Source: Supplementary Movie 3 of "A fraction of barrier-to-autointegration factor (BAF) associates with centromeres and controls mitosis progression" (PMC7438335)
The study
The authors work in cultured Drosophila S2 cells. They use RNAi and tagged proteins to ask what BAF, the centromere protein CENP-C and the phosphatase PP4 do in cell division. BAF is a small protein that helps attach chromatin to the nuclear envelope.

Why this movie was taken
It belongs to a live-imaging set following single cells through mitosis. Endogenous CENP-C was depleted by RNAi, and the cells express an RNAi-resistant GFP-tagged CENP-C lacking the FIM, the short motif that binds the PP4 subunit Falafel (GFP::CENP-CΔFIM, green). Nup-107::mRFP (red), a nuclear pore protein, labels the nuclear envelope. Left panel: transmitted light, projection of three z-planes. Right panel: merged fluorescence, maximum projection of all z-planes. Spinning-disc microscopy, one stack every 2 min; printed clock (hours:minutes) from 00:00 to 02:20, 71 frames. No scale bar is visible.

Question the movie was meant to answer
In a cell with this altered CENP-C, how does mitosis proceed over time, how does the nuclear envelope label behave, and what do the resulting cells look like?

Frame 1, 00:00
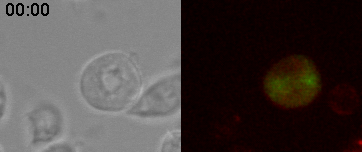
The cell at the centre is a Drosophila S2 cell that is probably already in mitosis. It has rounded up, and Nup-107 is spread through the whole cell rather than forming a nuclear rim, whereas an adjacent cell keeps the faint Nup-107 ring of an intact interphase envelope. In the study's control division, Nup-107 likewise spreads through the cell once the envelope opens. A compact clear body near the cell centre in transmitted light is unlabelled; it may be a vacuole or other inclusion, or part of the spindle region.

CENP-C normally links centromeric chromatin to the kinetochore, which captures spindle microtubules. From other work, BAF is released from chromatin by phosphorylation as mitosis begins, and its dephosphorylation helps it rebind and rebuild the envelope around the segregated chromosomes (PMC11835388). CENP-C's FIM motif binds Falafel, which brings PP4 to centromeres (PMC4354016). Here the replacement CENP-C lacks that motif, so the movie asks whether division and envelope reassembly proceed properly when this docking is lost.

GFP::CENP-CΔFIM is mostly diffuse, with two broad enrichments on opposite sides of the cell, one containing a brighter spot. These could be pools near the spindle poles or clustered centromeres blurred by the projection; discrete paired centromere dots cannot be resolved. The exact stage is therefore uncertain: prometaphase or metaphase fits best, and the time of mitotic entry was not recorded.

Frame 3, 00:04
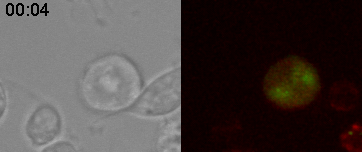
The cell is still held in mitosis: it stays round, shows no elongation or furrow, and Nup-107 remains dispersed with no rim rebuilding around chromatin. The two GFP::CENP-CΔFIM enrichments are no farther apart than at the start, which argues against ongoing anaphase separation, although the axis between them has turned by about 20°. That turn could reflect the spindle rotating or the whole cell rolling.

By 00:04 the pool farther from the attached neighbour contains two or so small foci. These are plausibly centromeres, which would fit earlier evidence that CENP-C lacking the motif reaches centromeres as well as the wild-type protein does (PMC4354016). They are seen clearly only in this frame, so a change in focus or signal could also have revealed them. If they are centromeres, some chromosomes probably lie off the midplane, as in prometaphase, but without a DNA or tubulin marker this remains a guess. The attached neighbour keeps its faint interphase Nup-107 ring, so the label can still report an intact envelope.

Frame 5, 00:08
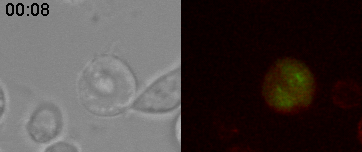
The cell remains in mitosis with no sign of anaphase. It stays round, shows no furrow, and Nup-107 is still dispersed with no envelope reforming. The two GFP::CENP-CΔFIM pools are slightly closer in projection, and the axis between them keeps turning the same way, about 20° since 00:04 and about 40° since the start. A steady turn like this could be the spindle rotating, as astral microtubules and cortical motors can do in other cells, or the whole loosely attached cell rolling.

The small foci seen at 00:04 in the pool away from the neighbour have blurred, while the opposite pool now holds a brighter, elongated focus. Centromeres moving on the spindle could do this, but so could clustering or overlap in the projection, so chromosome alignment cannot be judged. A nearby cell with a strong Nup-107 signal, now almost out of view, carried a compact GFP dot at 00:04 and 00:06, probably a centromere cluster. This supports the idea that CENP-C without its FIM can still reach centromeres.

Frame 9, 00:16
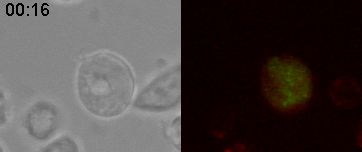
The cell is still in mitosis at 00:16, but its CENP-C has been rearranged. The two broad GFP::CENP-CΔFIM pools stay distinct until about 00:10, then draw closer and blur. By 00:14 the brighter foci lie roughly in a row, and by 00:16 several weak spots are scattered along a loose band across the cell. This merging is the opposite of anaphase separation. It could reflect chromosomes gathering toward a metaphase plate, with the spots being centromeres, or a spindle (or whole cell) that has continued to turn, so that the pools overlap in projection. The continuing change in axis favours some rotation, but without a DNA or tubulin marker the two cannot be separated.

Nup-107 stays dispersed, with no rim rebuilding. The cell outline is slightly more oval, but there is no furrow, and the transmitted-light focus has shifted, so this is not convincing elongation. Mitosis has therefore lasted at least 16 minutes, which alone does not show a delay.

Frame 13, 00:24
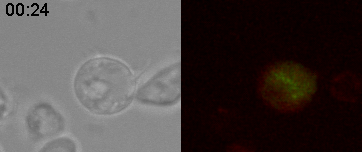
The cell is still in mitosis, and its CENP-C has condensed into a narrower band, which fits chromosomes gathering at or near a metaphase plate. The weak GFP::CENP-CΔFIM spots stay loosely scattered through 00:20, sharpen into short bright streaks by 00:22, and form an oblique line by 00:24. If these are centromeres, the line strengthens the alignment reading. However, the long axis of the CENP-C signal has turned steadily in one direction since the start, by roughly 120°, so a rotating spindle or rolling cell could also bring them into line in projection. Individual sister centromere pairs still cannot be resolved.

The band runs alongside the clear body seen in transmitted light rather than across its middle, so that body is probably not the spindle. No parallel sets of centromeres have separated and Nup-107 shows no rim, so there is no sign of anaphase or envelope reassembly. The cell stays nearly round, with no furrow. In the study's control cell, CENP-C had split into two bars 22 minutes after envelope breakdown, so this cell is now slower than that one example. A fine strand near the neighbour by 00:22 is plausibly a retraction fibre or thin protrusion from either cell.

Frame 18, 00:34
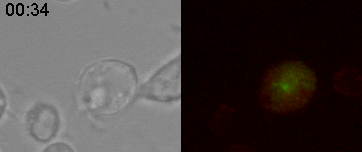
The cell is still in mitosis, and its CENP-C is drawing into a smaller area without separating. The GFP::CENP-CΔFIM band of 00:24 shortens into streaks by 00:26 and, after 00:28, contracts to a central cluster with one dominant bright focus at 00:34. If these are centromeres, they may be packing together, or a plate may be turning so that it is seen from another angle; focal change could also hide weaker spots. Compaction therefore doesn't prove better alignment, and no sister sets move apart as in anaphase.

Nup-107 remains dispersed, with no rim rebuilding, and no furrow forms. Small surface projections come and go, probably blebs or protrusions from a still-active cortex rather than cytokinesis. Mitosis now exceeds 34 minutes, even though its start was missed, against about 22 minutes from envelope breakdown to anaphase in the study's control cell. That points to a delay, though one control cell does not show how variable the timing is.

The clear body now lies well off-centre and stays compact, so it is most likely a vacuole or other inclusion.

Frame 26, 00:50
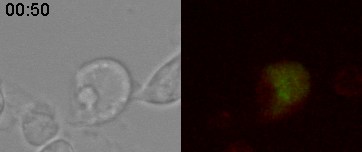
The cell is still in mitosis at 00:50, and its interior has become more lopsided without dividing. The single CENP-C focus of 00:34 does not last: GFP::CENP-CΔFIM loosens into patchy streaks, so that compaction was probably a passing change in centromere arrangement or viewing angle rather than tighter alignment. No two sets move apart, no furrow forms, and Nup-107 builds no rim.

From about 00:44, and clearly by 00:48, the diffuse CENP-C pool develops a notch on the side away from the attached neighbour. The vacuole-like body lies in that notch, so it probably excludes the protein as it shifts or the cell rolls. The remaining pool overlaps a smooth, granule-poor zone, plausibly the spindle region, from which organelles are largely excluded in other mitotic cells. Weak Nup-107 signal persists outside the pool.

At least 50 minutes without anaphase is more than twice the roughly 22 minutes from envelope breakdown to anaphase in the study's control cell, so mitosis is prolonged here. Small protrusions still come and go at the cortex.

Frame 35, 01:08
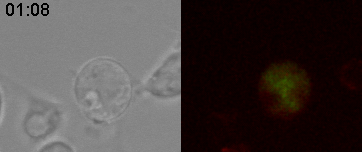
The cell is still in mitosis at 01:08, and its CENP-C spreads apart and regathers without completing anaphase. GFP::CENP-CΔFIM keeps its crescent around the vacuole-like body. A bright focus lies toward one end of the crescent by 00:56 and is sharp at 01:00, and by 01:02 short streaks lie in both arms. Two separated groups could suggest anaphase, but the cell does not form a furrow, and by 01:08 the signal forms one irregular, bent band through the cell centre. If the streaks are centromeres, chromosomes are probably still moving on the spindle without holding a stable plate. A turning spindle or cell could produce the same pattern in projection.

Nup-107 remains diffuse with no rim, so envelope reassembly has not begun. It is about a third weaker beside the vacuole-like body, where CENP-C is also excluded, as expected if an organelle displaces cytoplasm there. The ruffled cortex smooths by 01:08 and the cell becomes rounder, the opposite of division-related elongation. At least 68 minutes without anaphase is about three times the interval in the study's control cell, although the cause of the delay cannot be read from this cell alone.

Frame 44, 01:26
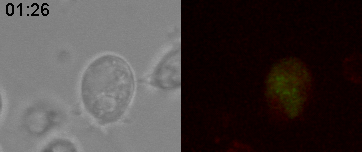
The cell is still without a furrow at 01:26, but after rounding up by about 01:14 it is lengthening again. From about 01:20 it becomes an oval, about a third longer than wide by 01:26 and more elongated than during its earlier taper around 00:52, narrowing at the end that holds the vacuole-like body. This could be early anaphase elongation, but an uneven cortex could do the same: a bleb forms at 01:12 and protrusions sprout at the tapering end by 01:20, so local cortical contraction or pull on the substrate is also plausible.

GFP::CENP-CΔFIM loses its bent band by 01:16, gathers into a compact central cluster at 01:20, then loosens into several spots by 01:26. If these are centromeres, they have clustered and dispersed again, as they did after 00:34, without splitting into two sets. The diffuse pool also extends beside the vacuole-like body into the tapered end, probably following the cell's new shape.

Nup-107 remains dispersed with no rim, so envelope reassembly has not begun. Anaphase is possible but unproven.

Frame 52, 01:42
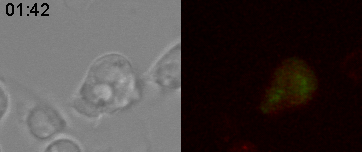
The cell's cortex becomes strongly asymmetric by 01:42, and its CENP-C separates into two pools, making this the best candidate for anaphase so far. Until 01:36 the cell stays in mitosis: GFP::CENP-CΔFIM gathers into a band beside the vacuole-like body, then arches around it. The oval seen at 01:26 broadens at its tapered end without separating CENP-C, so that elongation was probably not anaphase.

A bleb forms on the side toward the neighbour by 01:40, and by 01:42 a broad lobe bulges from the opposite side. In other cells, such cortical activity often accompanies anaphase and cytokinesis. One CENP-C pool now extends into the lobe, while the other lies toward the neighbour. They could be segregating centromere sets, but the gap overlaps the vacuole-like body, which may simply exclude the protein, and a similar split at 01:02 reversed.

No clear furrow crosses the cell, and Nup-107 forms no rim, so chromosome segregation and envelope reassembly remain unconfirmed.

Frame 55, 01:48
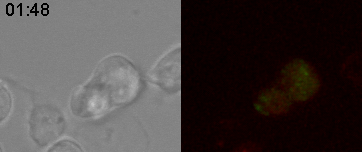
The cell has now probably entered anaphase and begun cytokinesis after more than 100 minutes in mitosis, but it is dividing unequally. The lobe away from the neighbour blebs vigorously at 01:44, then smooths as a waist appears at 01:46 and deepens by 01:48. The waist is clearer on one flank, so the contractile ring, not labelled here, may be ingressing unevenly. Unlike the earlier shape changes, this one progresses frame by frame, and the outermost CENP-C foci of the two halves move from about half a cell diameter apart at 01:42 to about a full diameter at 01:48, which strengthens the anaphase reading of 01:42.

GFP::CENP-CΔFIM forms small foci in the smaller lobe at 01:44 that lie at its far end by 01:48, as centromeres leading chromosomes poleward would. The larger lobe keeps most of the diffuse protein and several spots, the brightest near its outer side, so equal segregation cannot be judged. The vacuole-like body sits in the smaller lobe and may still shape the gap between pools.

Nup-107 fills both lobes diffusely without a rim, so envelope reassembly is not yet visible.

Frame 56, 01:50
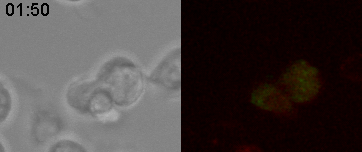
Cytokinesis is continuing, with the two unequal lobes more distinct at 01:50. The larger lobe has rounded up, and a cleft now shows on both flanks where only one was clear at 01:48, as expected if a contractile ring is tightening around the cell. The transmitted-light focus has shifted, however, so some of this apparent deepening may be optical. The vacuole-like body sits in the smaller lobe beside the new cleft, where it could hinder ingression, though that is a guess. The refractile patch just outside it may be a bleb or another out-of-focus part of the cell.

GFP::CENP-CΔFIM still occupies both lobes, and two foci remain at the far end of the smaller one, about as bright as at 01:48 but within a wider diffuse patch. Their staying there fits centromeres held near a pole, though the weak, scattered spots in the larger lobe still prevent any judgement of equal segregation. Nup-107 persists around the vacuole-like body and toward the waist without forming a rim, so envelope reassembly is not yet detectable.

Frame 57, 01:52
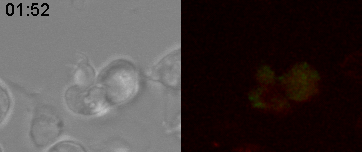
The smaller half of the dividing cell has pushed out a third rounded lobe beside the cleft within two minutes, so its cortex is unstable while cytokinesis continues. A large bleb, in which pressure drives cytoplasm through a weakened cortex, best fits this speed. A multipolar division with a second furrow is possible but would need chromosomes in the new lobe. GFP::CENP-CΔFIM fills that lobe mostly diffusely, as soluble protein carried in with cytoplasm would, and no distinct centromere foci are resolved inside it. Nup-107 signal links the lobe to the smaller half, while a notch parts it from the larger one. Fine projections at its tip may be thin protrusions or retraction fibres.

The CENP-C foci at the smaller half's far end persist and remain plausible segregated centromeres. The larger half stays round with mostly diffuse CENP-C and a few weak spots. Nup-107 persists in the CENP-C-poor region of the smaller half but still forms no rim. The vacuole-like body is less distinct, though focus has shifted.

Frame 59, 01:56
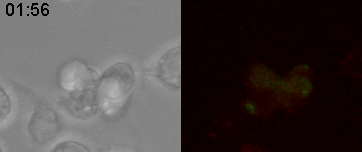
The dividing cell now has three bodies, and the third lobe has grown and lasted instead of retracting. It swells into a tapered shape with a thin tip by 01:54, then rounds up by 01:56 to about the size of the smaller half. Small blebs usually retract sooner, so an unstable cortex with misplaced furrowing, or a three-way division, becomes more plausible. The lobe still holds only diffuse GFP::CENP-CΔFIM, with no clear centromere foci, so it may lack chromosomes. At 01:54 a CENP-C gap still parts the lobe from the larger half, and Nup-107 links it to the smaller half; by 01:56 both signals also run on into the larger half. Cytoplasm may still pass through an incompletely closed furrow, although overlap in projection could mimic a connection.

The far-end CENP-C foci in the smaller half merge into one compact, persistent cluster, while small foci appear on the neighbour-facing side of the larger half. Centromere groups at opposite ends strengthen the case for anaphase, though not for equal segregation. Nup-107 still forms no clear rim around either group.

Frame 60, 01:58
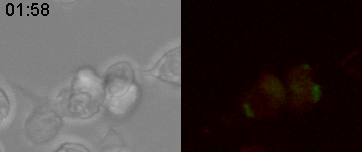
The dividing cell has resolved into two daughters, and the third lobe now belongs to only one of them. Diffuse GFP::CENP-CΔFIM, continuous between the lobe and the neighbour-side half at 01:56, is split by a narrow gap, as expected if the furrow has closed most of the way; a thin intercellular bridge could still remain. The lobe has drawn in against the far daughter. This favours a large, unstable cortical bulge being reabsorbed over a three-way division, and makes the daughters less unequal than they seemed.

CENP-C is now brightest at the outer ends of both daughters, as a short bar in one and a broader patch in the other. These are plausibly clustered centromeres that have reached opposite poles, the strongest evidence yet for anaphase. A small separate focus persists at the neighbour-side daughter's edge, possibly a chromosome apart from the main group.

Nup-107 remains diffuse in both daughters, with no clear rim around either cluster, about 16 minutes after the CENP-C pools first split. In the study's control cell, Nup-107 gathered on both chromatin masses within 8 to 10 minutes of anaphase, so envelope reassembly looks late here, if the 01:42 split was anaphase.

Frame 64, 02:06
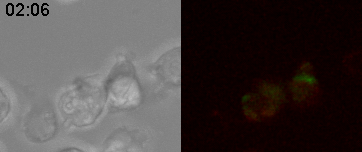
Nup-107 begins to gather again by 02:06, the first sign of pore proteins reassembling after more than two hours of even dispersal. It brightens as two patches at the outer end of the far daughter, near its weak CENP-C foci, while total Nup-107 in the pair does not rise, so existing protein is moving rather than new protein appearing. This comes about 24 minutes after CENP-C split at 01:42, against 8 to 10 minutes after anaphase in the study's control cell. The patches form no rim, so a proper envelope is unproven.

The far daughter has reabsorbed its bulge into one rounded body by 02:00, which supports the large-bleb reading over a three-way division, although a new indentation forms on its flank from 02:02. The neighbour-side daughter stays two-lobed, and its smaller lobe, which carries the separate CENP-C focus, narrows to a taper by 02:06. The gap in CENP-C between daughters persists, so the furrow has not visibly reopened.

In the neighbour-side daughter, the GFP::CENP-CΔFIM bar shifts from the outer edge to lie across the cell at the lobe boundary. Chromosomes relaxing from the pole as the spindle disassembles could do this, as could the daughter rotating. The far daughter's bar breaks into dimmer, separate foci by 02:00, probably centromeres spreading apart, though focus may contribute.

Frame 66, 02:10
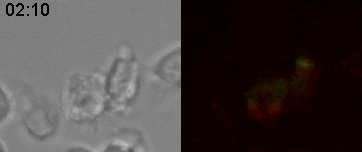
Nup-107 keeps concentrating in both daughters, so pore-protein reassembly is under way while the cells still remodel. In the far daughter it intensifies into two patches at one end, and a weak CENP-C focus borders one of them, with most of the diffuse CENP-C on the sister-facing side. The patches could be envelope starting to assemble around poorly gathered chromatin, or membrane and pore-protein pools crowded around the vacuole-like body; neither forms a rim. The daughter's ragged outline suggests a still-active cortex, although focus has shifted.

The neighbour-side daughter lengthens into a narrow body pressed against its sister, while its GFP::CENP-CΔFIM bar broadens in the tapered lobe at 02:08 and forms a compact cluster at the outer tip by 02:10. The inward shift I tentatively linked to spindle disassembly was therefore probably at least partly rotation or reshaping of the daughter. Nup-107 is about 1.7 times the daughter's average over this cluster at 02:10, having shown no such enrichment at 02:06. That could be early envelope assembly on chromatin, but it forms no rim and projection alone could overlay the signals.

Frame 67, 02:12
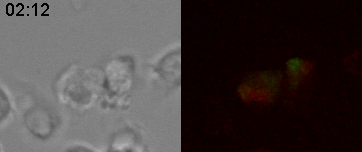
The far daughter's two Nup-107 patches join into one broad band, and its weak CENP-C focus now lies inside the outer edge of that band. A reforming but irregular nuclear envelope would fit, since centromeres often sit at the edge of the nucleus; pore-protein pools merging as the cell turns would fit too. No continuous rim is visible.

The neighbour-side daughter contracts from a narrow body into a rounder one, leaving a cluster of small beads at its base beside the cleft. That end was already bumpy at 02:10, so the beads are probably small blebs or membrane left as the cortex pulled back. Shed cell fragments are also possible, and nothing here shows whether the daughter is healthy.

Its GFP::CENP-CΔFIM cluster broadens into a rounded patch, while the brightest Nup-107 now lies mainly beside it, toward the outer lobe. The overlap at 02:10 lasted only one frame, so it was more likely projection or passing contact than stable envelope assembly. The patch could be centromeres loosely grouped on chromatin or protein collecting in a forming nucleus, but no Nup-107 rim encloses it. The gap between daughters persists, so they remain divided.

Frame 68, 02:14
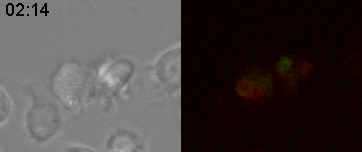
The far daughter's Nup-107 draws into a rounded, patchy body filling roughly a third of the cell, with a CENP-C focus at its outer margin and above-average Nup-107 over that focus. This is the best candidate so far for a re-forming nucleus, about half an hour after CENP-C split, but it lacks the clear rim that a control daughter had by this stage, so its envelope is probably incomplete or irregular.

The neighbour-side daughter keeps reshaping and its contents now sort into two parts, so it has not yet settled into a stable interphase form. A smooth oval lobe holds its brightest Nup-107, while the GFP::CENP-CΔFIM patch has shifted toward the sister, over a refractile, uneven region with only weak Nup-107. A new bulge in an unstable cortex could do this, as could the daughter rolling. The Nup-107 in the lobe is a compact patch rather than a rim and the main CENP-C patch lies outside it, so it may be a pore-protein pool; a small nucleus around the stray focus seen in this daughter's smaller lobe earlier is only a guess. The beads at the daughter's base lose definition, perhaps through partial retraction, although the focal shift could also blur them.

The gap between daughters narrows on one side but persists, giving no sign that cytokinesis has reversed.

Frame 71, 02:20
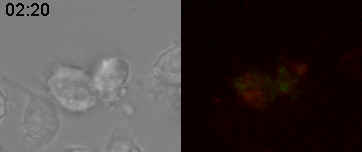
The far daughter ends the movie with a lasting but malformed Nup-107 body, while the neighbour-side daughter has no recognisable nucleus. In the far daughter the Nup-107-rich body keeps the same area from 02:12 to 02:20 and a CENP-C focus stays at its outer side, so it is more than a passing pool; the inner oval contour seen at 02:20 could be this nucleus or the vacuole-like body. Its Nup-107 stays patchy, without the rim that encloses CENP-C in control daughters. The daughter itself rounds up, then broadens into an oval by 02:18.

In the neighbour-side daughter, the compact GFP::CENP-CΔFIM patch loosens from 02:16 and spreads along the sister-facing side, so a stable centromere cluster is not maintained or not resolved. Its brightest Nup-107 stays apart in the smooth outer lobe.

CENP-C signals from the daughters nearly meet by 02:20, but the cleft persists, so contact or overlap is likelier than furrow regression. Beads now lie beyond the neighbour-side daughter, making shed fragments or beaded retraction fibres more plausible.

About 38 minutes after CENP-C split, envelope reassembly is therefore late and irregular compared with the study's control cell, though dim signal could hide a weak rim. Two single cells cannot show that losing the FIM is the cause.

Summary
CENP-C normally links centromeric chromatin to kinetochores. Its FIM brings PP4 to centromeres through Falafel (PMC4354016), and BAF dephosphorylation helps rebuild the nuclear envelope after segregation (PMC11835388). Here a rounded S2 cell, already mitotic at 00:00 with Nup-107 dispersed, stays undivided for over 100 minutes. GFP::CENP-CΔFIM remains largely diffuse, with weak, probably centromeric foci that repeatedly line up (00:24), cluster (00:34, 01:20) and scatter without lasting separation. The axis of the CENP-C signal turns steadily by roughly 120° in the first 24 minutes, so spindle or cell rotation contributes.

From about 01:42 the cortex bulges and CENP-C splits into two pools, whose foci move about a cell diameter apart by 01:48 as a waist deepens, probably marking anaphase and early cytokinesis. The far half extrudes a large lobe at 01:52, which grows and is reabsorbed by 02:00. At 01:58 two daughters lie apart, with CENP-C brightest at their outer ends, the best evidence for segregation. Nup-107 stays evenly dispersed until 02:04, then gathers from 02:06: in the far daughter into a lasting, patchy body with a CENP-C focus at its margin, and in the other into a compact patch apart from most of the CENP-C. Beads appear beside that daughter from 02:12.

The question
The movie answers the question largely by comparison with the study's control cell. That cell reaches anaphase 22 minutes after envelope breakdown and regathers Nup-107 on chromatin 8 to 10 minutes later, as rims around its CENP-C. This cell takes more than 100 minutes to reach a probable anaphase, and about 24 minutes more before Nup-107 concentrates. Both intervals are therefore long, although mitotic entry is not recorded and anaphase is inferred from CENP-C and the furrow. Nup-107 dispersal during mitosis occurs in the control too; whether its strong, persistent signal here is soluble protein or membrane remnants cannot be told. Neither daughter has a clear rim by 02:20. The far one probably holds a misshapen nucleus; the other has none that can be recognised. Equal segregation cannot be judged. A second cell with the same CENP-C, in another of the study's movies, also stays round for over 80 minutes, but so few cells cannot attribute this to losing the FIM.

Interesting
First, CENP-C foci align, cluster and scatter repeatedly before division, and they stand out only about twofold over the cell's average CENP-C, against four- to fivefold for the compact cluster in the control. Chromosomes may fail to hold a stable plate, keeping the spindle checkpoint active, or the spindle may simply turn; expression level or light damage could also matter. Confidence is low to moderate. Labelled histone and tubulin, Mad2 or BubR1 reporters, and lower light doses in matched wild-type rescue cells would test this.

Second, the far half extrudes a lobe nearly its own size, then reabsorbs it (01:52 to 02:00). This suggests unbalanced cortical tension, perhaps worsened by the vacuole-like body. I am fairly sure of the event, not its cause. Myosin, anillin and membrane markers across many cells would show whether it depends on CENP-C.

Third, Nup-107 regathers late and without increasing in total (02:06 to 02:20), and lies partly apart from CENP-C. Pore proteins may assemble on poorly gathered chromatin or away from it, as could happen if BAF returned late or unevenly, or the cells may be deteriorating, as the beads might suggest. I am confident of the regathering, less of its meaning. DNA, lamin and BAF labels, a viability marker and longer imaging would distinguish these.

